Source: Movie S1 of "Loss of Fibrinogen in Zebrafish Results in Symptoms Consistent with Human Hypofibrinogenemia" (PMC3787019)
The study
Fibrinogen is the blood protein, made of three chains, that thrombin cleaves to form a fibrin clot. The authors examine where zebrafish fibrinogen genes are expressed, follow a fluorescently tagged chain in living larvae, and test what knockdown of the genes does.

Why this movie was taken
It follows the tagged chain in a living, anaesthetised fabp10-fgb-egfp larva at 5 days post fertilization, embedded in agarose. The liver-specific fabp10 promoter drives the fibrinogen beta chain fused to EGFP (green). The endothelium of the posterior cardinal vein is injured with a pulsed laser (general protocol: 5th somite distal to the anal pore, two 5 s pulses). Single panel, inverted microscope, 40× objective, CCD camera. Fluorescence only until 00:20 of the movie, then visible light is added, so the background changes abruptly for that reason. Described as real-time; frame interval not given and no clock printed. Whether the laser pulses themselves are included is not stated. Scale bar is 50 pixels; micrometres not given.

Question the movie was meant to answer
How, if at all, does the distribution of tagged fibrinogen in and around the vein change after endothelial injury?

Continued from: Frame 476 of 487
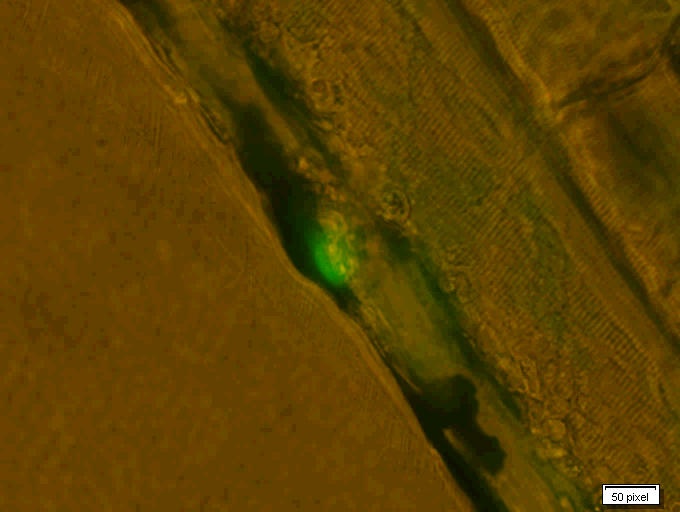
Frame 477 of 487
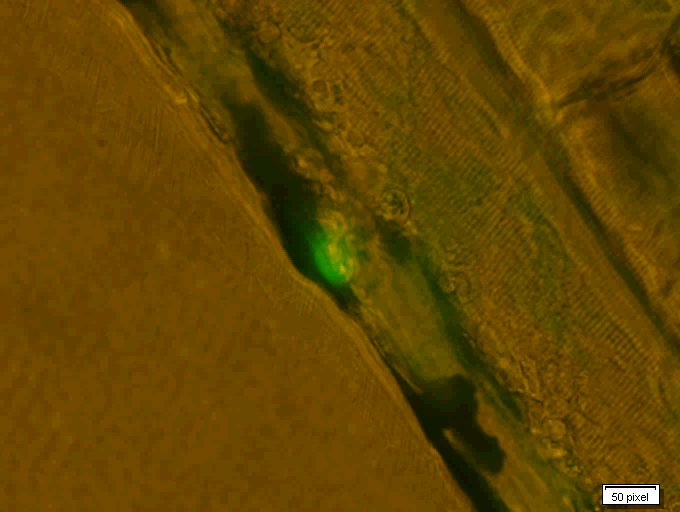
The plug does not detectably change over this single frame step: tagged fibrinogen stays in the same compact mass against the wall side, and the curved outlines over its lumen-facing side keep their arrangement. Cells caught in fibrin would hold still like this, but so would tissue lying above or below the vein.

In the lumen beyond the plug, the nearly smooth plasma band regains faint lengthwise texture, and fine streaks also show in the narrow channel between the far melanophore-like patch and the trunk. Blood cells blurred as they pass could produce both. Fine grain also shifts in the featureless area outside the body, where no blood runs, but only about a third as much, and the muscle is as steady as that area. A refresh of the compressed image therefore does not account for the change, and this step agrees with continuing movement in the lumen and along the plug's trunk-facing side. A single step gives no direction.

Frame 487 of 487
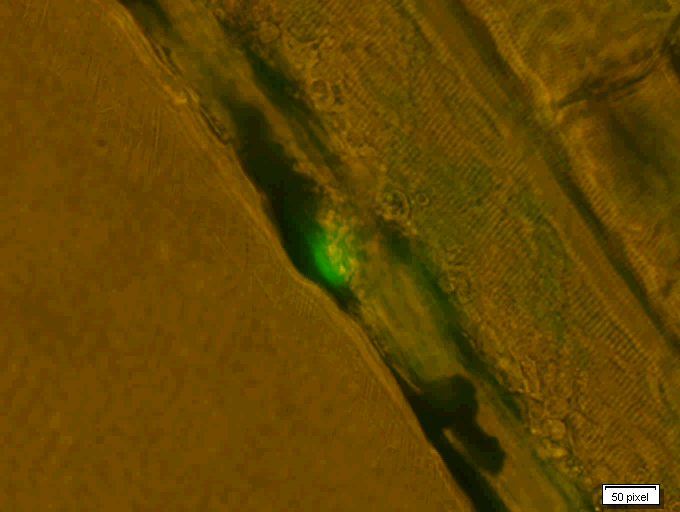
The plug keeps its tagged fibrinogen at the wall side while blood probably streams through the lumen beside and beyond it. Lengthwise streaks strengthen across the plasma band, nearly vanish, then return in a different arrangement, while muscle striations and pigment edges stay put. The changing zone runs unbroken along the plug's trunk-facing side, so the plug probably narrows the vein without closing it, unless a vessel at another depth overlaps. Direction cannot be read.

The arched outlines at one end of the plug break into scattered grains within a single frame step and stay that way. The muscle and the plug's core do not change in that step, so a focus change is unlikely. At the plug's other end a bright grain appears in the same frame and remains. Loosely held cells shifting and a new one lodging at the plug's surface would fit, though no label identifies them. A small round body, probably a blood cell in a side branch, also comes to rest over the trunk muscle nearby.

Overall, soluble tagged fibrinogen became concentrated at one wall-side site, grew and then nearly levelled off, most simply as fibrin in a local clot. No lysis or large fragment loss is visible, but the laser strike, thrombin activity and complete occlusion were not shown.

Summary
Hepatocytes make the EGFP-tagged fibrinogen beta chain and, once it is built into fibrinogen, secrete it into plasma. Known coagulation biology predicts that thrombin at damaged endothelium turns this soluble protein into fibrin. Times here assume the light switch near frame 397 is 00:20.

At first the tagged protein filled the vein as a faint band, interrupted where pigment probably masks it. One site at the vein's margin began a steady rise at about 3 to 4 s, showed a distinct focus by 6 s (frame 123) and was clearly accumulating by 9 s (frame 184). Uptake was fastest between about 9 and 12 s, fell by roughly a third by 18 s (frame 367), and then dropped sharply toward a near-plateau by 20 s. Fibrin polymerising and holding tagged chains is the simplest explanation, though activated thrombocytes may bind some fibrinogen. The pace fits venous laser injuries in other larvae, where occlusion takes from under 20 s (median, PMC9744294) to about 72 s (mean, PMC7826895).

Transmitted light then placed the deposit on the body-margin side of the vessel corridor, beside a melanophore-like patch. Until the end, about 24 s, the mass persisted without evident lysis or large fragment loss and probably still gained a few percent. Changing streaks before, beside and beyond it suggest that blood kept moving past it.

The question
Tagged fibrinogen changed from a diffuse plasma signal to one compact, growing deposit at or near the vein's margin, while the rest of the band changed little. Frames 1 and 62 show no deposit, frame 123 its early rise, frames 184–367 its main growth and frame 397 its near-plateau. Frames 405–487 give its anatomical setting, but their added light prevents direct brightness comparison with earlier frames.

The movie answers clearly that local accumulation occurred, but only partly that injury caused it. No laser strike or uninjured control is visible. It does not prove that the deposit is fibrin or exclude a confined pocket outside the lumen. Complete occlusion was not seen: movement continued along the deposit's trunk-facing side, although a vessel overlapping at another depth could contribute to it.

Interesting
1. The deposit's crisp outer border abuts a melanophore-like patch. I earlier took that border as support for wall anchoring, but pigment may simply hide part of the mass. Masking is plausible, with moderate confidence. Confocal imaging of pigment-free larvae with labelled endothelium would test it.

2. Growth slowed sharply only after about 18 s, while the plasma band stayed visible, so general fibrinogen depletion is unlikely to have slowed it. Thrombin inhibition, wound coverage or reduced local flow could explain this. The slowing is fairly secure, its cause is not. Longer fluorescence-only imaging with bleaching controls, in antithrombin-deficient and control larvae, could separate the causes.

3. Grains and curved outlines overlie the plug's lumen-facing side. Late in the movie those at one end rearrange within a single frame while the muscle stays still, and a new grain settles at the other end. Blood cells held loosely at the plug's surface would do this and a focus change is unlikely, but nothing identifies the cells, so confidence is moderate that they move and low on what they are. Imaging labelled thrombocytes and erythrocytes alongside tagged fibrinogen at high speed would identify trapped cells and show which way blood passes the plug.

